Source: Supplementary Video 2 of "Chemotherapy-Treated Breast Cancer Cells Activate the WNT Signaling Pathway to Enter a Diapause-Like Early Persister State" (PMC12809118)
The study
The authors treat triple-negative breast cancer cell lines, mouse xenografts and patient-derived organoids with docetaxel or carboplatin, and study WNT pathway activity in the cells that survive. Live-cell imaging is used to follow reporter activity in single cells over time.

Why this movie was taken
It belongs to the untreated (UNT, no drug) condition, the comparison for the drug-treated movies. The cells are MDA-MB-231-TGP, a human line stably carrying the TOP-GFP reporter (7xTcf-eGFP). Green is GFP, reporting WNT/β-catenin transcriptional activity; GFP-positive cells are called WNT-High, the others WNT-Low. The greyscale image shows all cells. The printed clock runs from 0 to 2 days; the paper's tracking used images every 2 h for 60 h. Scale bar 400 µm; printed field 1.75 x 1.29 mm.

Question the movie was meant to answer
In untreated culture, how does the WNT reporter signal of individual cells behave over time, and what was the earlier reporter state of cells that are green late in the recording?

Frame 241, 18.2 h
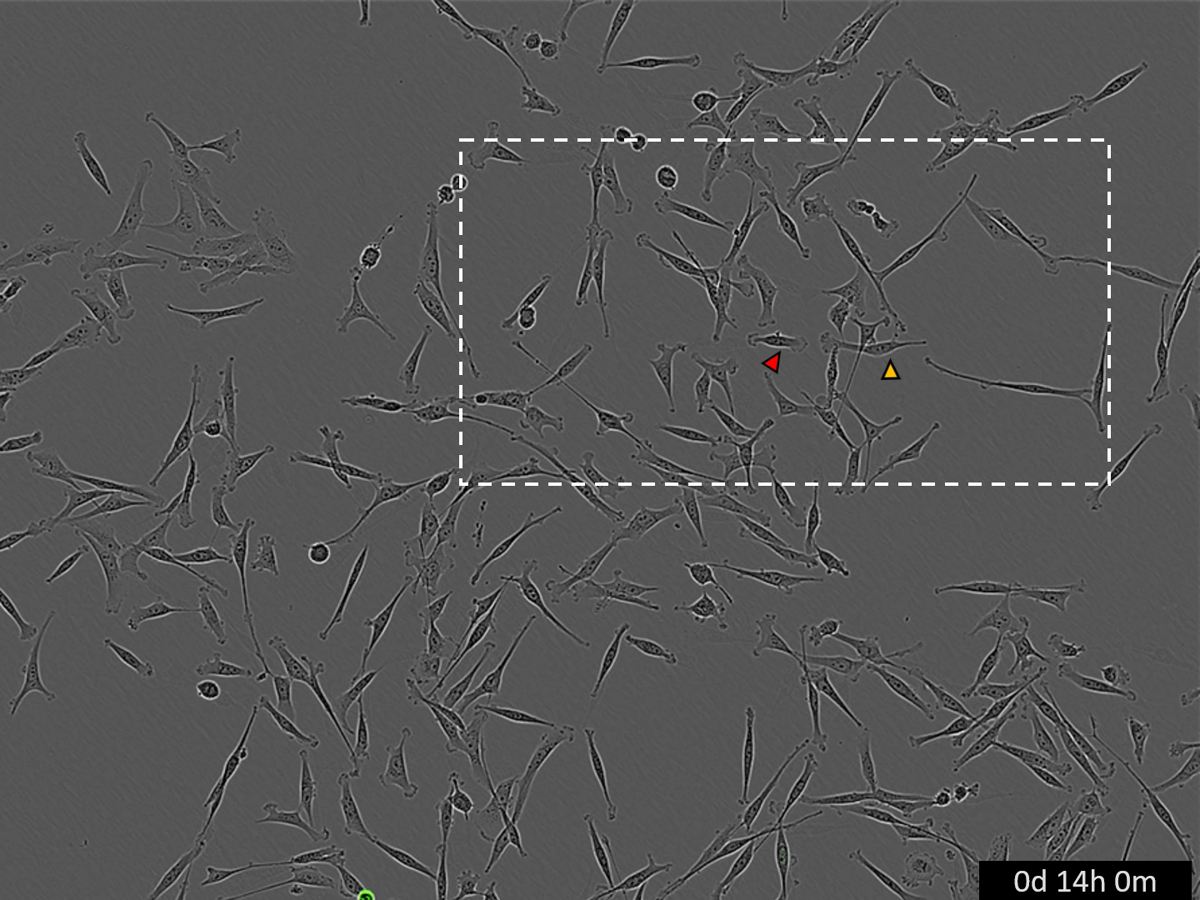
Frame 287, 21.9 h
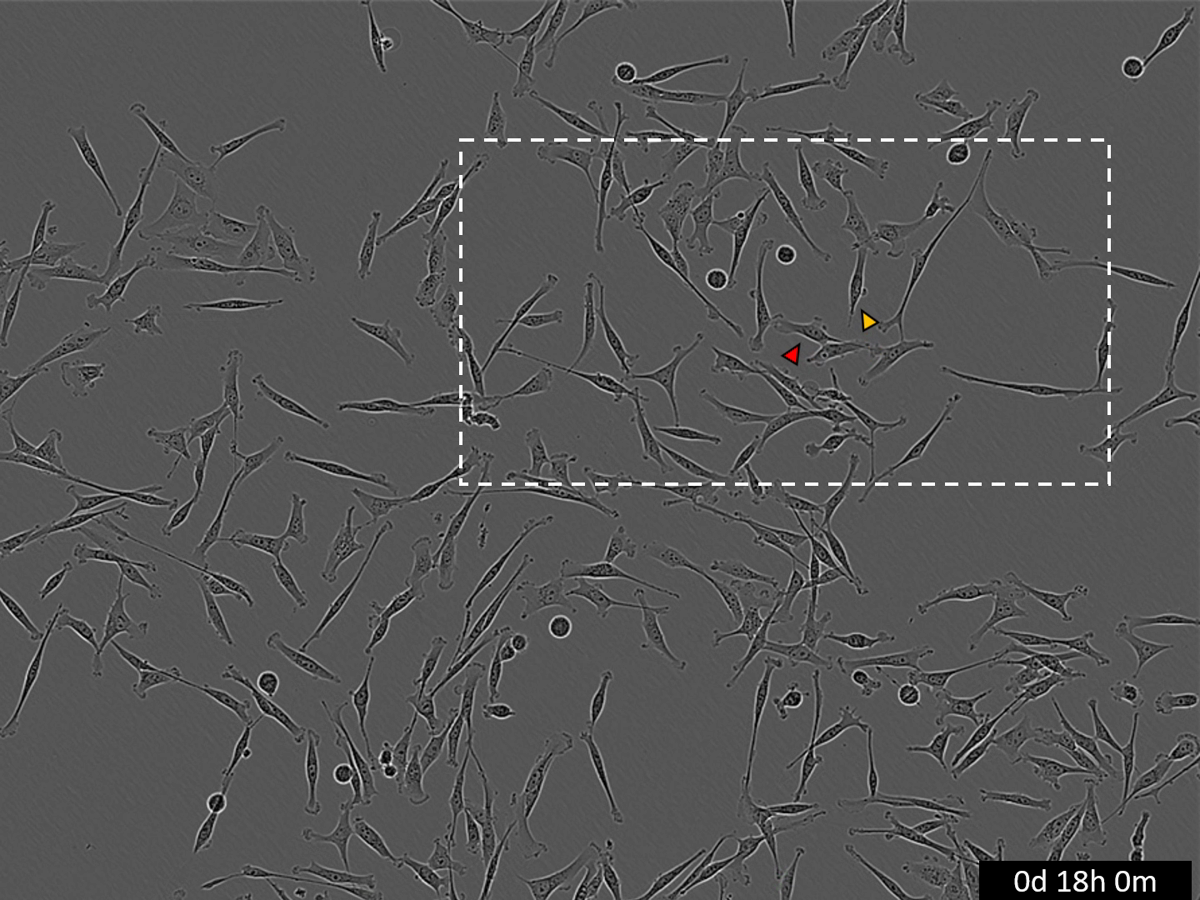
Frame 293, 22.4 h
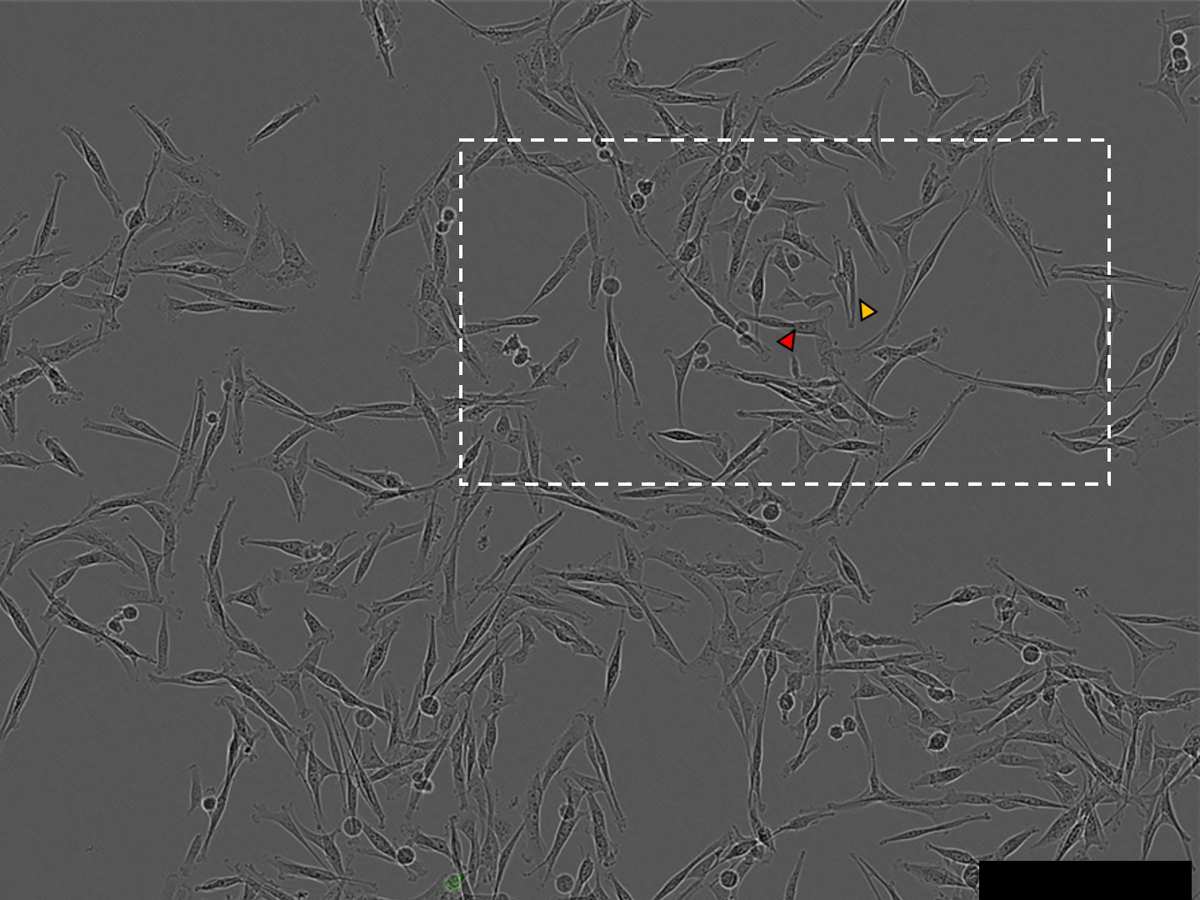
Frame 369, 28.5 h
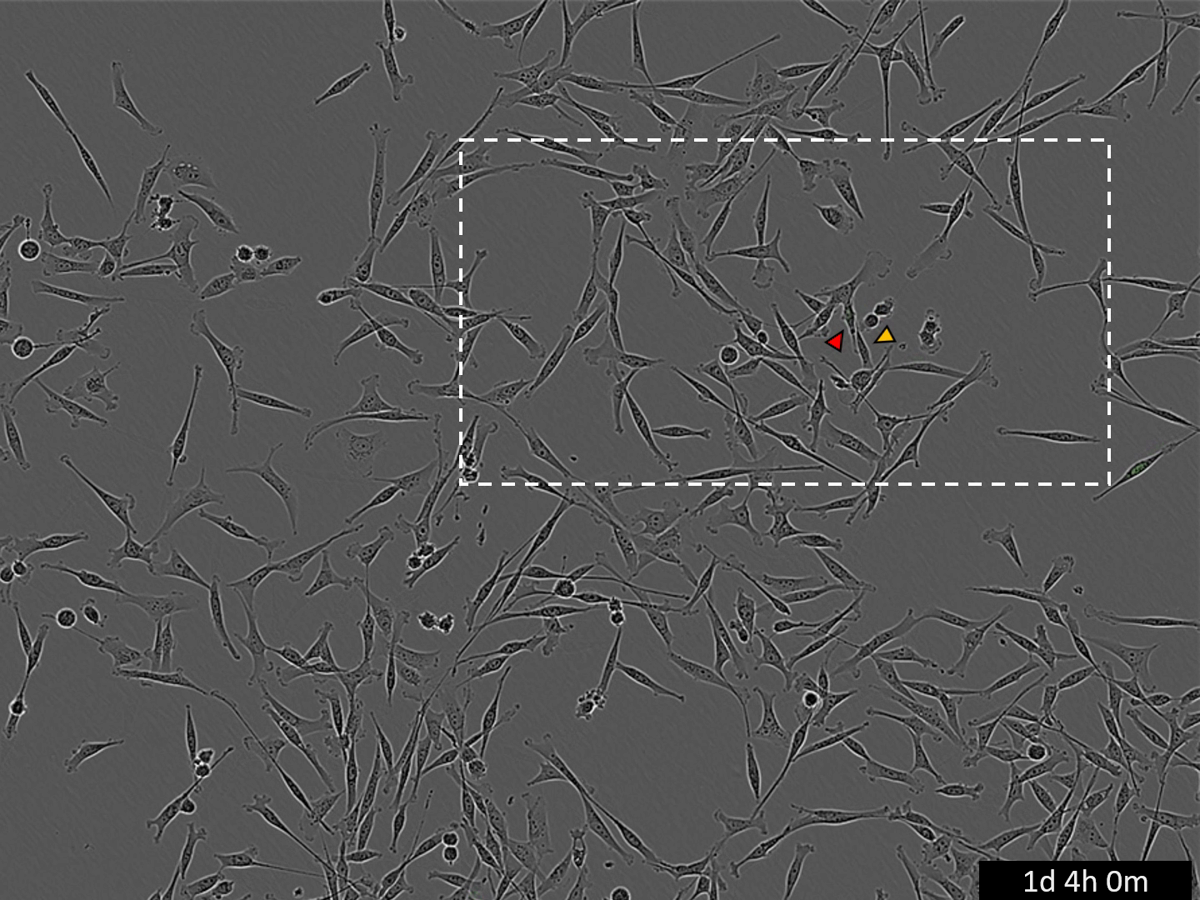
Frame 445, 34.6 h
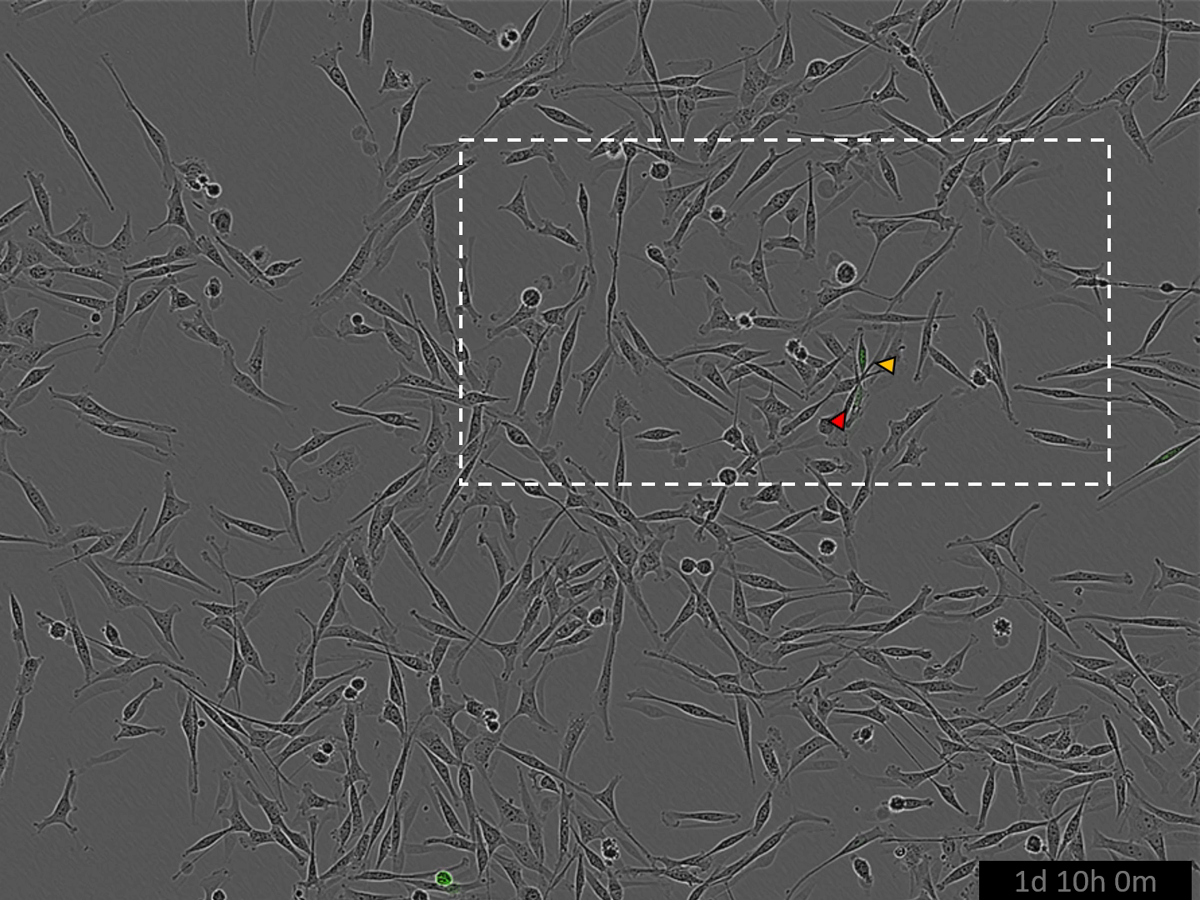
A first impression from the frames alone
Cells that were WNT-High from the start repeatedly round and re-spread but never visibly yield two positive daughters. Seen: a bright GFP-positive cell is round at 14 h, returns round at 32-36 h, is a spread spindle at 38-42 h, and is compact again by 44-48 h. No second equally bright cell appears beside it. The companion untreated recording, used in the notes, follows this cell and another early positive as single positive cells for 48 h while the culture multiplies. Known: soluble GFP is split between daughters, so division should give two dimmer positives. Inference: strongly WNT-High cells may cycle slowly, fail or abort division, or switch between rounded and spread migration. A slow-cycling untreated state would bear directly on drug survival. The sample is one or two cells, partly out of view.

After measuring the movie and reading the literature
Two WNT-active cells seen not dividing
In one untreated breast cancer culture that roughly doubled in two days, both reporter-bright cells that could be followed (2 of 2) rounded up and flattened out again with no visible division, but without matched reporter-negative cells this cannot show that they cycle slowly, and a dimmer reporter-positive cell nearby probably did divide.

First, what could not be tested. Whether WNT-High cells cycle slowly needs matched WNT-Low cells tracked the same way, a cell-cycle or DNA marker, and a second untreated field. None was available or done, so the cause is untested and the claim covers only two cells.

The description itself holds. Videos 1 and 2 show one field at two crops. The bright cell at the lower edge of Video 2 is Video 1's yellow-arrow cell; the second cell that seems to enter at 44 h is its red-arrow cell. Both were green at time zero, and Video 1 keeps both in view for 48 h.

In 2 of 2 cells I saw no division. The yellow cell is a spindle to 10 h, rounded or compact from 14 to 36 h, a spindle at 38-42 h and compact at the end. The red cell rounds near 2 h and at 10-12 h, then stays spread. No second positive appears nearby, and early signal dips during rounding recover in both.

Several measurements go the other way. The yellow cell's overlay splits in two at 0, 6 and 12 h, though one body follows each time. Its signal is 24% lower in the second half and falls to 8.8k at 48 h without recovery before the movie ends, so death or division beginning in the last three stills is possible. The 20 h image is missing. Green objects in the full field rise from 4 to 16. In Video 2 a faint green spindle at 22 h is a rounded green doublet at 24 h and two green spindles by 30 h: a probable division of a dim positive, which also shows that the sampling can reveal one. Fig S5B has one arrowed WNT-High cell at 0 h and two arrows later; that may be a division, but neither legend nor pixels settle it.

Chance is a real rival. Detected cells rose about 2.3-fold. With random division at that rate, two undivided cells would occur about 18% of the time; at the paper's 21.66 h doubling time about 5%. The authors also picked cells that could be followed.

The general idea is the source paper's: untreated WNT-High cells have a MYC-low, diapause-like signature, and forced WNT activation slows growth. Its tracking scores reporter state, not division. Slow-cycling cells in untreated MDA-MB-231 are known from dye retention (PMC6267670).

Conclusion: a small, real observation that fits the paper's claim and cannot test it. Scoring divisions in the authors' 100 tracked untreated cells against WNT-Low neighbours would.

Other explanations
1. Chance plus selection of easily followed cells, no WNT link: about 0.37. For: n=2, no matched controls, a dim positive that probably divided. Against: population data favour slower growth of WNT-active cells.
2. Failed mitosis or slippage in the yellow cell (compact 14-36 h, then re-spread as one): about 0.08. For: one body after a long compact phase. Against: irregular or polygonal at 22, 28 and 32 h. No DNA marker, so untested.
3. Division missed, one daughter losing GFP or falling below the display threshold: about 0.05. For: 2-h sampling, the 18-22 h gap, split overlay at 0, 6 and 12 h, the late signal fall. Against: recovery after earlier dips, no second green object.
4. Yellow cell dying or beginning division at 44-48 h: cannot be excluded for the last three stills; it does not explain the first 42 h.
5. Display artefact: rejected; shape changes are in the greyscale image at real stills.

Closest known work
Nearest: PMC12809118 (source; passages and figures opened): reports reduced proliferation and MYC-low, diapause-like signatures for WNT-active populations. Left as new: only the division history and shape changes of two native WNT-High cells.
PMC6267670 (passages opened): slow-cycling, dye-retaining, drug-resistant subpopulation in untreated MDA-MB-231 and MCF-7. Same: slow cycling without drug in this line. Differs: dye retention over passages, no live WNT reporter; WNT genes modestly down in DiD+ MCF-7.
PMC2826402 (abstract seen, not opened): 7xTcf-eGFP vectors; no division result in the abstract.
PMC2716500 (abstract seen, not opened): WNT interference reduces breast cancer proliferation, the opposite direction.
PMC7215480 (abstract seen, not opened): mitotic slippage in MDA-MB-231 after doxorubicin.

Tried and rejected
First overlay measurement merged both cells at 0-8 h; redone with separation. Division of the yellow cell at 12 h (round body plus green tail) rejected: one body at 14 h, signal recovers, and the red cell shows the same dip when it rounds. Division of the red cell at 14 h (two dark round cells beside it) rejected: the pair has no GFP while the green spindle persists. Video 1 as an independent replicate rejected: same field. Not done: matched WNT-Low tracking; other early positives; neighbours in Videos 3 and 5; Videos 4 and 6.

